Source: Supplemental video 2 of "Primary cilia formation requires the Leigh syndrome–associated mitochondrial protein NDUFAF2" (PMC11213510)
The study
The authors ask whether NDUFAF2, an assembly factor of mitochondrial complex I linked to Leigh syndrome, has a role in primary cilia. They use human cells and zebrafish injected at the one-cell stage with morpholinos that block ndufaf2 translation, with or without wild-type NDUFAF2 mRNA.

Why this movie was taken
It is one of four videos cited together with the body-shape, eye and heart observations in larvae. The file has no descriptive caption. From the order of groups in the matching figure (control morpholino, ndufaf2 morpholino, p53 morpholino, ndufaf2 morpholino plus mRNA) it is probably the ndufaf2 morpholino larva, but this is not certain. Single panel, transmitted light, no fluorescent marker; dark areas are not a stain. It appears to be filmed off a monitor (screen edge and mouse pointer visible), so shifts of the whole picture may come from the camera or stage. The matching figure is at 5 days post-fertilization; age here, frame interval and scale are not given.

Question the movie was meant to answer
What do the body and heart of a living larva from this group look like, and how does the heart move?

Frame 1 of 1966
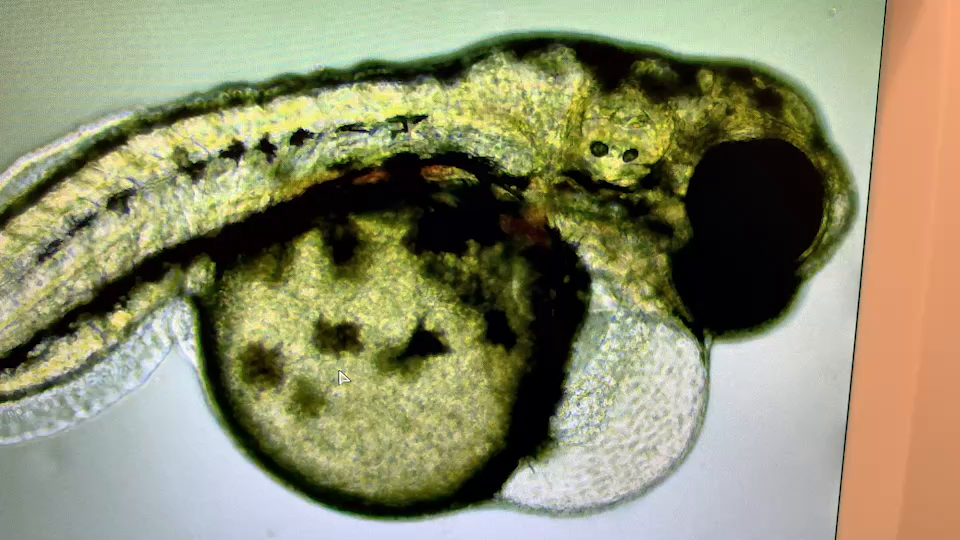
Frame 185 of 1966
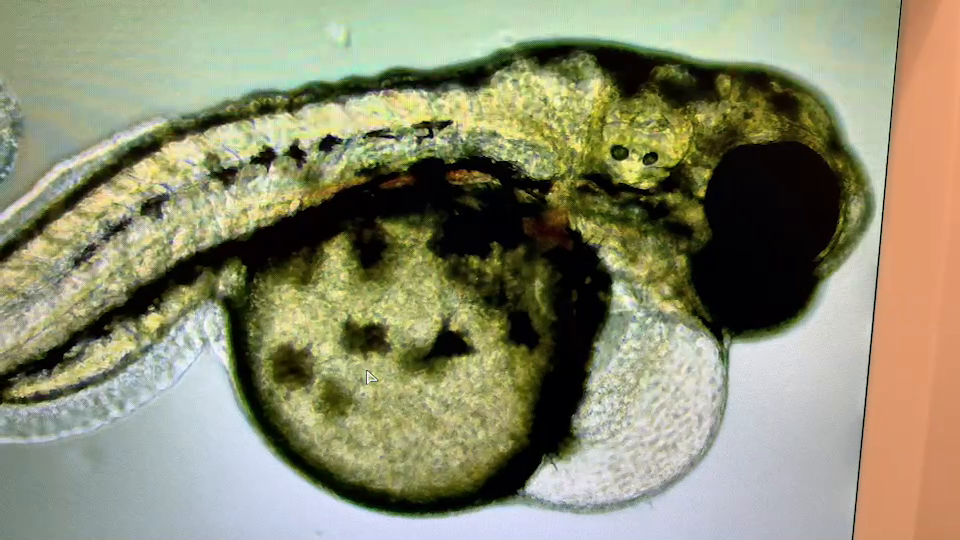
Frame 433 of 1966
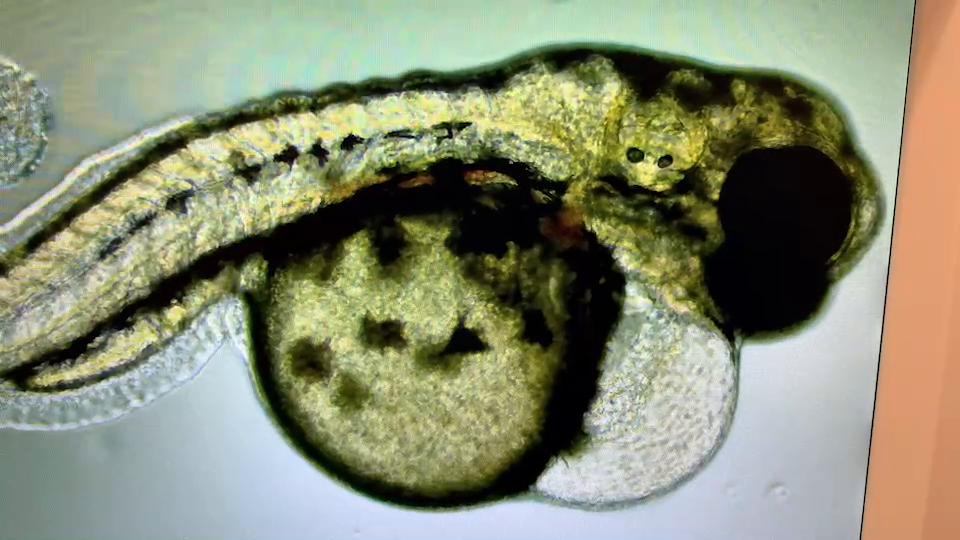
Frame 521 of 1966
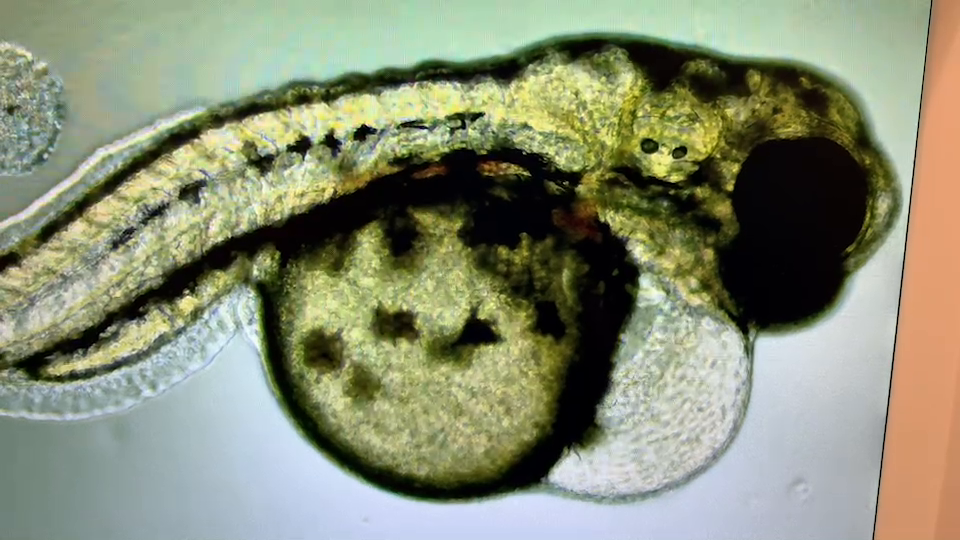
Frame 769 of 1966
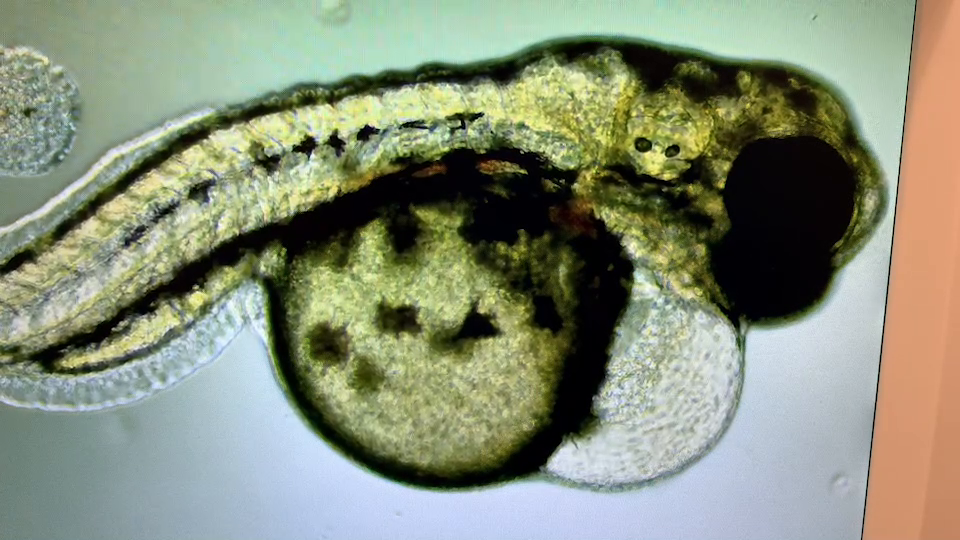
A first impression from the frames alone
The whole visible heart beats about five times slower than in the companion videos, with no faster region. The strip contracts about every 70 frames and rests for most of each cycle, against about 12 to 15 frames reported for the other three larvae. A failed atrioventricular connection would normally leave the atrium beating faster than the ventricle, yet no faster region is seen. The ratio near five also leaves room for a hidden fast pacemaker that captures muscle only about every fifth impulse, which is a guess. Complex I failure, a pacemaker defect, severe edema or morpholino toxicity could all give this rate.

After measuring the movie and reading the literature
One swollen larva's heart beats five times slower
In the one zebrafish larva filmed with a hugely swollen heart sac, the heart contracts about once every 70 video frames, roughly five times more slowly than in the three companion larvae, and no part of the visible heart is seen moving faster.

What cannot be tested comes first. One severely edematous larva was filmed, its group is inferred, and frame rate, temperature and electrical activity are unknown. The cause of what follows is therefore open.

A healthy five-day zebrafish heart beats about two to three times a second. In Supplemental Video 2 the heart is drawn into a thin strip across a swollen pericardium. It twitches, then lies still. Strip motion measured against the overlying skin shows 27 bursts, one of them overlapping a tail bout, and 25 of 26 intervals are 64-80 frames. The skin has no such rhythm. The three companion larvae beat every 12.2, 15.1 and 13.1 frames, though the first is a weak signal when averaged over its heart box. So the slow beat is present in 1 of 1 edematous larva and 0 of 3 companions, a factor of 4.7-5.8. All files share length and a 60-frame codec pattern, which makes a different frame rate unlikely but does not exclude a slow-motion export. At an assumed 30 frames per second the rates are about 25 and 119-147 per minute.

The claim of no faster region holds within limits. Upper strip, lower strip and venous pole each move once per beat. Added movement at the companions' rate is recovered at 0.25 px in the lower strip and venous pole and at 0.5 px in the upper strip; a cruder test needed 1 px in the upper strip. The venous pole has a small 14.8-frame maximum close to a codec harmonic, which I do not count as a beat but cannot fully dismiss. A fast chamber block is not supported; an atrium hidden behind pigment, or impulses without movement, remain possible. The idea of one capture in five compares different animals, and the intervals give no sign of it. One 124-frame gap falls during picture motion and is uninterpretable.

The source paper reports edema and plots pericardial effusion under the words heart failure. Neither Supplemental Figure 5 nor any supplement legend gives a heart rate. The kind of phenotype is known: DLST loss slows the zebrafish heart to 68 against 163 per minute with low ATP, and isl1 morphants reach 59 with edema. What is left as new is one probable ndufaf2 morphant with a more extreme rate.

My conclusion: a real, regular, severe bradycardia in one sick, edematous larva, unreported as a rate but ordinary in kind. Direct slowing by complex I loss and secondary failure are not separated.

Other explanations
1. Secondary heart failure, edema or morpholino toxicity, about 0.5 as main cause. For: huge pericardium, stretched heart, large yolk, curved body; MO2 is milder than MO1 (Fig. 2B-E, Supplemental Fig. 5b), and MO1 alone gave some larvae with 3 otic vesicles (Supplemental Fig. 5d). Against: effusion is rescued by mRNA (Fig. 2E), but rate was not scored.
2. Fast pacemaker with fixed 5:1 exit block, about 0.07. For: ratio near 5. Against: ratio compares different animals (4.7-5.8); intervals drift smoothly; venous pole moves once per beat. Silent electrical activity is untested, and the 124-frame gap and the 14.8-frame venous-pole maximum are not fully explained away.
3. AV block with a faster atrium out of view, about 0.12. For: chamber borders are not visible and the atrium may be behind pigment. Against: three patches move 1:1.
4. Different playback speed, about 0.05. Against: same codec comb and clip lengths; a slow-motion export is not excluded.
5. Anesthesia or cooling in this larva only, about 0.1. Against deep anesthesia: tail bouts at frames 1577-1628 (supplied stills). Temperature and anesthesia during filming not found.
6. Codec artefact, below 0.02: comb at 60 frames, not 68-72.

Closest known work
Nearest: PMC4335124 (opened, passages): zebrafish dlst loss (schneckentempo) and dlst morphants. Same: mitochondrial gene, regular bradycardia, pericardial edema. Differs: 68 vs 163 bpm at 120 hpf (2.4-fold), normal contractility, pacing and ATP measured, citric-acid-cycle enzyme rather than complex I assembly.
PMC3597335 (opened, passages): isl1 morphants 59 bpm with pauses, WT 172 bpm; pericardial edema. Same: morphant bradycardia with edema. Differs: transcription factor, milder.
PMC5090966 (abstract only): miR-19b loss, severe bradycardia, reduced contractility. PMC7873885 (abstract only): fignl2 mutants, edema with reduced heart rate.
Left as new: only that one probable ndufaf2 morphant has an about 5-fold slow beat. No zebrafish complex I gene with a heart rate was found, in title-and-abstract searches only.

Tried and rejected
Keyframe artefact (60-frame comb, beat at 68-72). Picture drift as source of the rhythm (skin control lacks it). Full-spectrum peaks at 17 and 13.7 frames (harmonics of the ~69-frame beat). A faster line in rest phases: none convincing, within the limits given. Venous-pole 14.8-frame maximum: probably codec, not proven. Travelling delay along the strip: flat at 4-frame sampling, unresolved. 124-frame gap as a dropped beat: unresolved. Second onset detector: too contaminated by picture motion to use.

